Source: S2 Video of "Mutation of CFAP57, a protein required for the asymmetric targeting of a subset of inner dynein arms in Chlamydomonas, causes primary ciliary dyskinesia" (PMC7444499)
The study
The authors sequenced exomes of people with primary ciliary dyskinesia (PCD) whose cilia look normal by electron microscopy, found a variant in CFAP57 in one subject, and studied this gene in human airway cells and in the green alga Chlamydomonas.

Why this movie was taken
It is part of the description of ciliary motion in the subject's cells; S1 Video is the matching healthy control. Shown are human nasal epithelial cells from PCD subject 2-II, apparently homozygous for CFAP57 c.1762C>T, expanded in culture, differentiated at an air-liquid interface, lifted off the support and imaged on a slide at ambient temperature. Single panel, cells seen in profile, DIC transmitted light with a 60x oil objective; no fluorescent marker. Recorded at 200 frames per second (5 ms per recorded frame), played at 25% of normal speed. The printed number appears to be a frame counter (0003 to 0042), not a time. Scale bar 5 µm.

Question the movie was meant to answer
How do the cilia on these cells move, and what shape do they take through the beat?

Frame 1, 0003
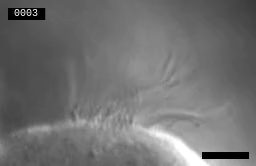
A multiciliated human airway cell lies in profile, its domed apical surface carrying cilia into the medium. Each motile cilium contains a 9+2 microtubule axoneme. Dynein arms slide neighbouring doublets, and basal anchoring and interdoublet links turn sliding into bending. Outer arms mainly set beat frequency and power, while inner arms shape the bend. In a normal beat, a fairly straight cilium sweeps over in the effective stroke, then returns curled and closer to the surface, so the cycle drives mucus one way. CFAP57 is a WD-repeat axonemal protein; subject 2-II's c.1762C>T change probably truncates it. Because PCD here comes with normal-looking ultrastructure, the test is whether bending itself is altered.

At this instant, the cilia occupy different positions. One on one flank stands nearly upright, about 6–7 µm tall, whereas on the other flank a bundle arches low over the membrane and further shafts rise obliquely above it. The short, dense texture between them is probably ciliary bases mixed with microvilli. Long cilia have therefore been built, and the arched bundle shows that they can be curved. One frame cannot separate effective from recovery stroke, or active bending from a resting shape; the following frames must show that.

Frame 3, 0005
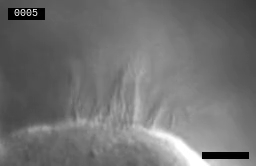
The cilia are beating actively: over two counts, about 10 ms if each count is one recorded frame, those on the sloping flank swing up from their low arch toward upright, their lower shafts turning from nearly flat to roughly 60°. Their bases rise first: at 0004 an arch still runs outward from the risen shafts, and at 0005 a faint distal trace remains low over the slope. The central cilia, which lay low with upturned ends at 0003, rise just as fast, and fairly straight shafts about 6 µm tall now stand there. A base-first rise with a trailing distal part suggests that dynein-driven sliding reverses near the base and the bend travels tipward, although crossing cilia prevent tracing any single axoneme throughout. The low arch was therefore a phase of motion, not a fixed resting shape.

Shafts now rise from the dense central texture, supporting its reading as partly ciliary bases. The opposite-flank cilium stays nearly upright, so movement is uneven across this cell. Speed alone cannot identify the stroke; the return swing is needed. These cilia clearly retain motor activity and bending, but a subtler waveform defect remains possible.

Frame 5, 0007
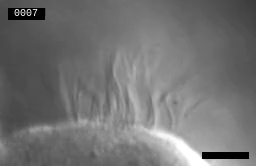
The cilia continue swinging in one direction, away from the sloping flank, with bases leading and tips trailing. About 10 ms ago, one shaft on that flank leaned outward and was fairly straight; now its lower part is upright and its distal part hooks back, at roughly 3.5 µm above the membrane. In central cilia the shafts lean further over, and the comparable bend lies higher, at about 4–6 µm. This strengthens the idea of a base-to-tip bend, with central cilia slightly ahead in phase, although overlapping shafts mean I am partly comparing different cilia.

A localized bend probably reflects dynein sliding that switches along the axoneme, with fluid drag adding to the tip lag. The hooked shape resembles a recovery stroke in normal airway cilia, but the opposite swing must confirm this. The opposite-flank cilium, nearly upright before, now tilts the same way, its tip shifted over 1 µm, so it is motile and shares the group's direction.

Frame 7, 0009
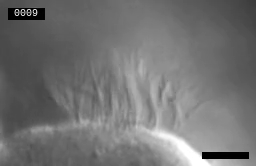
The cilia carry on the same swing, now about 30 ms long if each count is one recorded frame, and their bends are moving toward the tips. On the sloping flank, a cilium that bent back about 3.5 µm above the membrane now has a longer shaft tilted in the direction of travel, with its bend nearer 5 µm. That implies propagation of very roughly 0.1–0.2 µm per ms, as expected if the zone of dynein switching travels along the axoneme.

The opposite-flank cilia have moved furthest: their lower shafts lean about 45° while their distal parts stay steeper, with tips roughly 1.5 µm further over. They too lead with the base. Central cilia still reach about 7–8 µm and look straighter, so my comparison with a recovery stroke is weakened; an extended effective stroke fits about as well. One low oblique shaft far down the slope barely moves, perhaps because it is out of phase or less motile.

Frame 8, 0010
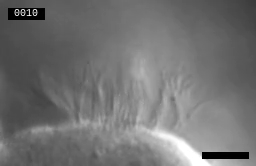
The return swing has begun, but not across the whole cell: cilia at the centre and on the sloping flank now reverse toward the slope, while those on the opposite flank still creep the other way, their tips advancing only about 0.5 µm. Within one count (about 5 ms), a shaft near the top of the slope changes from upright with its distal part leaning away to leaning outward, a shift of roughly 1 µm at 3 µm above the membrane. Overlap makes its identity uncertain.

Next to it, a blurred central cilium or bundle still slants the old way in its distal part, above lower shafts that already lean toward the slope. Reversal therefore probably starts near the base, as the active dyneins switch to the opposite side of the axoneme, and the new bend then travels tipward. The staggered turning suggests a phase gradient across the cell. Which swing is the effective stroke remains open; the low oblique shaft still hardly moves.

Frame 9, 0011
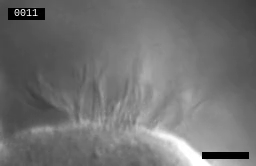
The reversal is spreading across the cell: cilia at the top of the slope now lean outward at roughly 45°, and central cilia tilt the same way more gently, while those on the opposite flank remain low and at most creep further over. A gap about 1.5 µm wide has opened in the central tuft, between cilia moving toward the slope and neighbours still leaning away. This boundary supports the staggered turning seen one count ago. Hydrodynamic coupling, which synchronises neighbours in other ciliated epithelia, could produce it, but so could weak coordination.

On the slope, shafts 3 µm above the membrane have shifted roughly 1–1.5 µm in one count, though their blurred distal parts make tracing uncertain. The lower shafts look fairly straight, so dyneins are probably bending a short zone near the base and carrying the shaft over largely extended. That would suit an effective stroke, yet the earlier swing also looked extended, so the assignment stays open.

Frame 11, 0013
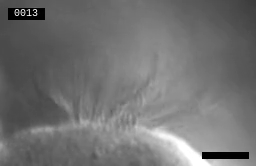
The reversal now reaches the opposite flank, while the cilia on the slope complete their swing down toward the membrane. In two counts, about 10 ms, their lower shafts drop from roughly 50° to about 20° and look fairly straight. Their fall from upright took about 20 ms, much the same as the 20 ms they needed to rise from the low arch to upright at 0003–0007, so speed does not tell the strokes apart. The fairly extended shape on the slope makes this swing a candidate for the effective stroke, though overlap blurs it.

Central cilia follow with their bases leading: their lower shafts lean about 45–50° toward the slope, while one distal part stays upright above a bend roughly 4–5 µm from the membrane. They are less straight than my last note suggested, and tips lag in both directions, probably through travelling dynein activity plus drag. Opposite-flank cilia hold low until 0012, then lift by 0013, their distal parts steeper than their lower shafts. This delayed start supports a phase gradient across the cell rather than immotility.

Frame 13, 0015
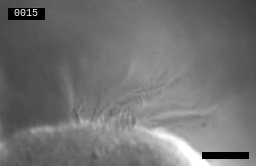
The swing toward the slope now involves all three groups of cilia, each at a different stage. The opposite-flank cilia accelerate: in two counts, about 10 ms, they rise from roughly 45° to nearly upright, moving 1.5–2 µm at 3 µm above the membrane. They stand about 6 µm tall and only gently curved, as an effective stroke would require.

The central cilia keep dropping, their shafts now mostly at 20–30°, but with distal ends still turned up, so the tips remain last to follow. The slope cilia descend only a little further, to about 10°, with slightly upturned tips. Their swing is slowing near its end, probably as dynein activity prepares to switch and bending resistance builds.

The turning has thus spread from centre and slope to the opposite flank, against the direction of this swing. If this is the effective stroke, that would be antiplectic coordination. That is the textbook arrangement for airway cilia, although whole tracheae of six animal species showed mostly waves running with transport instead (PMC8827335). Overlap, one cell and one cycle make the reading tentative.

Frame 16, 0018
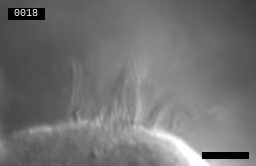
The slope and central cilia have turned around and begun a new swing away from the slope. Slope cilia hold almost flat at 0016, a brief pause at the end of the stroke. In the next count, about 5 ms, their lower shafts jump to roughly 55° while their distal parts still lie far out over the slope. By 0018 the short lower shafts stand at about 60° with a faint distal arch remaining, so the base leads again. This probably reflects dynein activity switching sides near the base and the new bend travelling tipward. The curved, trailing shape fits a recovery stroke.

In the centre, low shafts at 20–30° give way within about 5–10 ms to nearly upright ones some 7 µm tall, though overlap may exchange cilia. This rise is at least as fast as the fall before it, so speed still does not mark out an effective stroke. Opposite-flank cilia meanwhile creep further toward the slope, slowing near vertical, so the phase offset persists.

The configuration resembles 0004–0005, suggesting a cycle of 13–14 counts: roughly 15 Hz if each count is 5 ms. Rhythmic switching therefore survives in these cells.

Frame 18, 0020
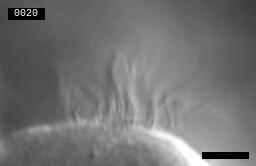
The swing away from the slope now includes every group, because the opposite-flank cilia have also reversed. They stood upright at 0018. Ten milliseconds later they lean away from the slope, with tips about 1.5 µm further over and shafts fairly straight. They turn some two counts after the slope cilia, as in the previous reversal, so the phase lag appears to repeat.

Elsewhere the bases still lead. Slope cilia have brought their lower shafts upright, but their distal parts hook back about 3 µm above the membrane. Central shafts lean away below and straighten or turn back above a bend at about 4–5 µm. This again fits dynein activity switching near the base and travelling tipward, with drag delaying the tip.

The shapes match 0007 most closely, so the cycle here is about 13 counts, or 15 Hz if each count is 5 ms. Central cilia still reach 7–8 µm mid-swing; if this is the recovery stroke, it is not uniformly low and curled. Overlap and the missing control prevent calling that a defect.

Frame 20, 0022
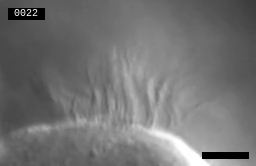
The cilia are finishing their swing away from the slope, as the bends run out toward the tips and the shafts straighten. On the slope, a cilium that hooked outward about 3 µm above the membrane now leans away for most of its visible length, up to about 4.5 µm. Its neighbour, hooked even lower 10 ms ago, has straightened too and now crosses it. In the centre, the bend at 4–5 µm has largely flattened into gently curved shafts reaching about 8 µm; they straighten more than they advance. This is expected if dynein-driven sliding spreads along the axoneme and the lagging distal part catches up.

Opposite-flank cilia travel furthest, their tips shifting another 1.5 µm or so while their lower shafts lean to roughly 50°. The arrangement resembles 0008–0009, so the phase offset and the 13–14-count cycle recur. Because the central cilia end this swing extended, a low, curled recovery stroke is still not evident there. The low oblique shaft far down the slope is in its place again after being absent around 0013–0018. A shaft that comes and goes with the beat is more likely part of a moving cilium, seen at one phase, than an immotile one.

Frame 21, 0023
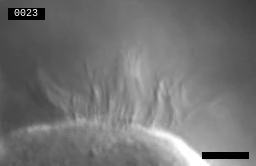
The cilia begin their second reversal, again staggered across the cell: the slope cilia turn back toward the slope while the opposite-flank cilia continue away, their tips advancing another 0.7 µm or so. In one count (about 5 ms) a slope shaft that leaned away now leans outward, a shift of roughly 1 µm near 3–4 µm above the membrane. Its crossing neighbour seems to move outward too, although the two could be exchanged.

In the centre, one cilium or bundle now leans toward the slope in its lowest 2–3 µm but still slants the old way above. This bend, absent at 0022, supports switching of dynein activity near the base before the distal axoneme responds.

The pattern closely matches 0010, 13 counts earlier, so the period is about 13–14 counts, or 14–15 Hz if each count is 5 ms. Recurrence of the stagger favours a stable phase gradient over random incoordination. The low oblique shaft still hardly moves.

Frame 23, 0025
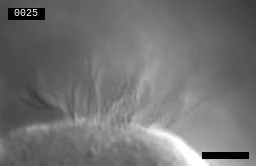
The swing toward the slope is spreading into the central cilia, and again the base moves first. Over two counts, about 10 ms, their lower shafts drop from near upright to roughly 45–50°, while the distal parts stay steep above a bend about 2.5–3 µm from the membrane. That bend sat lower one count ago, so it is probably climbing as the dynein switch travels tipward. Slope cilia are ahead, now mostly leaning outward at about 35–45°, although their blurred distal parts hide any curvature.

Neighbours on the opposite-flank side remain upright, which opens a gap of about 2.5 µm. The opposite-flank cilia settle slightly lower, their lowest shafts around 35–40°, and have not yet reversed. The arrangement matches roughly 0012, again 13 counts earlier, which supports a repeatable phase gradient.

The low oblique shaft now reaches about 1 µm nearer the centre, where it merges with descending slope cilia, so the two can no longer be told apart.

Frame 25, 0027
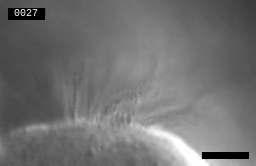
The swing toward the slope now recruits the opposite-flank cilia too, completing the second staggered reversal. Over about 10 ms their low, 35–40° shafts lift to nearly upright, with only a faint distal trace left behind, so the base probably leads again. The lift begins at 0026, 13 counts after the same lift at 0013, which strengthens the case for a regular beat of about 15 Hz and a stable phase lag.

Slope cilia meanwhile drop from about 40° to 15–20° and look fairly straight over some 6 µm. Central lower shafts sink from about 50° toward 30–45°, while faint distal parts still stand steeply beyond a bend roughly 3.5–5 µm above the membrane. That bend was nearer 3 µm before, as expected if the dynein switch travels tipward.

The low oblique shaft is no longer distinct in its old position, at the same phase of the beat as when it faded at 0013, which again ties it to the beating cilia, though defocus could also hide it.

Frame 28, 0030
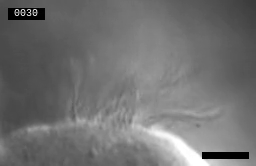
The swing toward the slope ends and the next one begins, with the central cilia reversing abruptly from the base. Their lower shafts stay low through 0029. Within one count, about 5 ms, they then stand at roughly 60–80°, up to about 5 µm above the membrane, while faint distal parts remain 3–4 µm farther toward the slope. The sudden rise, after slower settling, fits dynein activity switching sides near the base before the tips respond.

The slope cilia flatten over the same interval and take a shallow S-shape about 8 µm long, arched in the proximal half and upturned over the last 2 µm or so. Opposite bends on what looks like one shaft or bundle argue for travelling active bending rather than a rigid pivot, although drag could help turn up the tip.

Opposite-flank cilia stay near upright, still late. Because the centre turns while some slope cilia remain flat, my slope-first phase gradient, and the antiplectic reading built on it, was too simple.

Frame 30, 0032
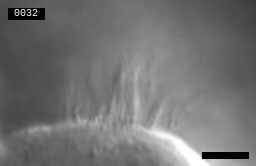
The slope cilia now join the swing away from the slope, bases first. In one count the flat S-shape is replaced by a low arch. By 0032 a lower shaft stands at about 60–65° while a faint distal part still curves outward. The arch rises from roughly 2.5 to 3.5 µm above the membrane in about 5 ms, or 0.2 µm per ms, matching the earlier estimate of bend propagation and fitting a dynein switch that travels tipward.

The central cilia are ahead: they are nearly upright and reach 6–7 µm, the faint parts once trailing toward the slope having largely caught up. Opposite-flank cilia begin leaning away only at 0032, shifting some 0.7 µm, though overlap could mimic this. This turn therefore runs centre, slope, then opposite flank.

The layout closely repeats 0019, 13 counts earlier, so rhythm persists. Curled slope cilia beside extended central ones suggest that this swing's shape varies with phase or viewing angle, so it cannot yet be called abnormal.

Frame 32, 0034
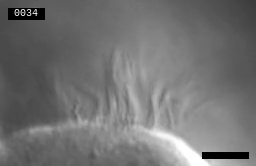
All three groups of cilia now swing away from the slope. The opposite-flank cilia clearly join: over about 10 ms their tips move roughly 1.3 µm and their lower shafts lean to about 60°, with steeper distal parts. That confirms the lean I doubted at 0032.

On the slope, a lower shaft that leaned outward is now upright and hooks outward about 3.5–4 µm above the membrane, where the bend was nearer 3 µm. This climb, about 0.1 µm per ms, again fits tipward dynein switching. A neighbouring lower shaft already leans away. Central shafts, upright before, now lean away below and steepen above about 4 µm, still reaching 7–8 µm.

The shapes recall 0007 and 0020, giving about 13.5 counts per beat, or 15 Hz. A faint low oblique shaft is visible again far down the slope. Its return near this phase suggests the trailing part of a beating cilium, although changing focus could explain it.

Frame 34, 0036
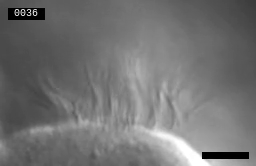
The cilia reach their third turning point, again staggered: the centre and slope start back toward the slope, while the opposite-flank cilia keep going the other way. At 0035 a tall central bundle still leans away along most of its length, reaching about 8 µm. One count (about 5 ms) later, its lowest 2–3 µm stands nearly upright, the middle still slants the old way and the top is blurred. Reversal therefore again begins near the base, as expected if dynein activity switches there first.

On the slope, one shaft straightens at 0035, then leans outward, shifting about 1 µm at 3–4 µm height. A neighbour still leans away across it, so identities could be exchanged. Opposite-flank tips advance another 1.5–2 µm, their shafts now near 45–50°.

The layout matches 0022–0023 and 0010, so the 13–14-count rhythm holds. The low oblique shaft stays put while its neighbours move, so if it is the trailing part of a beating cilium it pauses here. Its absence from 0027 to about 0032 still argues against a permanently still one.

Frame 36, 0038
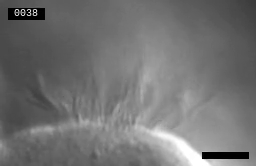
The swing toward the slope spreads from the slope into the centre, and the base again turns first. At 0037, central and upper-slope shafts lean toward the slope below but still slant the old way above a bend about 2–2.5 µm from the membrane. One count later the central lower shafts lie near 45°, and a distal part stands upright above a bend nearer 3 µm. A reversed zone of dynein activity climbing the axoneme would produce this, with drag holding back the tip.

Slope cilia have dropped to roughly 40°, blurred by their speed. Neighbours nearer the opposite flank stay upright, so a gap opens; the opposite-flank cilia settle to about 40° and have not turned.

The layout repeats 0025 and 0012, a third recurrence at 13 counts, so timing and stagger are reproducible even if bend shape is subtly altered. The low oblique shaft keeps its place but now merges with descending slope cilia, leaving its motility unresolved.

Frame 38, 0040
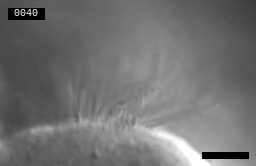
The opposite-flank cilia now join the swing toward the slope, completing the third staggered reversal. Over two counts, about 10 ms, their low shafts at roughly 40° blur and then give way to nearly upright ones. The same lift came at 0013–0014 and 0027, so the lag between groups recurs at the beat period of about 13 counts, or 15 Hz.

Slope cilia drop from about 40° to 15–20° and look fairly straight. Central lower shafts sink to around 30°, while a distal part is carried about 1.5 µm toward the slope yet stays upright. Its bend climbs from nearly 3 to roughly 4–5 µm above the membrane, as expected if dynein switching travels tipward.

The low oblique shaft fades again, at the same phase as at 0027. That favours part of a beating cilium over an immotile one, though descending neighbours could mask it. Any defect here is therefore more likely in waveform than rhythm; judging that needs the control.

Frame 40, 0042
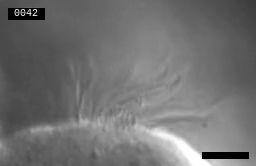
The swing toward the slope is running out, with the bends now near the tips. In the centre, shafts sink to about 20–25° and the steep distal part seen at 0040 is reduced to a short upward hook, only the last 1.5–2 µm. As the dynein switch travels tipward, less of the axoneme is left to catch up. Slope cilia settle from 15–20° to about 5–10°, more slowly than they fell, and again take an S-shape: arched proximally, upturned at the tip. It was there 13 counts ago, so it recurs. Opposite-flank cilia bring their lower shafts upright, while their tips still trail slightly the other way.

The central hook weakens my case that this swing is a straight effective stroke; both swings carry curved, lagging tips. The movie ends with about three regular cycles, near 15 Hz if each count is 5 ms. The motor and rhythm therefore persist, and a shape defect, perhaps from altered inner-arm function, can be judged only against the control.

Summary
A multiciliated airway cell carries 9+2 cilia whose dyneins slide neighbouring microtubule doublets; basal anchoring and links turn sliding into bending. Here the cilia swing away from the sloping flank at about 0003–0009, 0017–0022 and 0030–0035, and toward it at about 0010–0016, 0023–0029 and 0036–0042. Each beat takes about 13 counts (12.9–13.4 in the three groups), or 15 Hz if one count is 5 ms. At most turns the lower shaft moves first and the tip trails. Bends climb at roughly 0.1–0.2 µm per ms, probably because dynein activity switches near the base and the switch travels tipward, with drag delaying the tip. Centre and slope turn within about one count of each other, and the opposite flank follows two to three counts later (lifting at 0013, 0026 and 0039). A simple wave starting on the slope therefore does not hold, but the late opposite flank is reproducible. Motor activity and rhythm persist. I could not firmly assign effective and recovery strokes.

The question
The movie answers it partly. These cilia beat back and forth, regularly and base-first, and remain flexible. Central cilia are extended (7–8 µm) and gently curved late in the away swing (0022, 0035), then lower toward the slope with upturned tips (0015, 0042). Slope cilia lie nearly flat, sometimes S-shaped (0029, 0042), and rise again with outward hooks (0007, 0020, 0034). Both swings carry lagging tips, and the lower shafts take about four counts each way.

The control cell (S1 Video) beats differently. Its lower shafts sweep over in about 2 of 24–25 frames, rest leaning at 20–45° for roughly half the beat, then curl back over 6–8 frames, tilting to about 130° while the upper shafts stay near 60–95°. In the subject the swings are more equal, there is no comparably long rest, and the central lower shafts tilt back to only about 100°. This fits an altered waveform with less basal bending in the return. It is one cell each, with overlapping shafts and unknown viewing angles. The control's counter advances by three per frame, so I compare fractions of a beat, not frequencies. The movie cannot itself link the difference to CFAP57.

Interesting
1. The two swings take similar times, about four counts each for the lower shafts, where the control has a fast sweep and a slow, curled return. Nearly reciprocal motion would pump little net fluid. Confidence is moderate for this cell, low for the cause. Tracing isolated cilia in subject and control cells, with bead-flow measurements, would test it.

2. Opposite-flank cilia turn late at both ends of the beat, about two to three counts after the first group. This could be metachronal coupling that survives the variant, or differing basal-body orientation. The lag is fairly certain on this cell; its cause is not. Top-view recordings, raised viscosity and basal-foot staining would separate these.

3. The shallow S-shape at the end of the toward swing recurs after 13 counts (0029, 0042). Opposite bends could coexist because dynein switching reaches the tip late, perhaps through altered inner-arm control: in mouse sperm, loss of the long CFAP57 form disrupts inner arms, especially single-headed ones (PMC9977434). Confidence is low, since shafts overlap. Curvature maps of single cilia, before and after wild-type CFAP57 rescue, would test it.

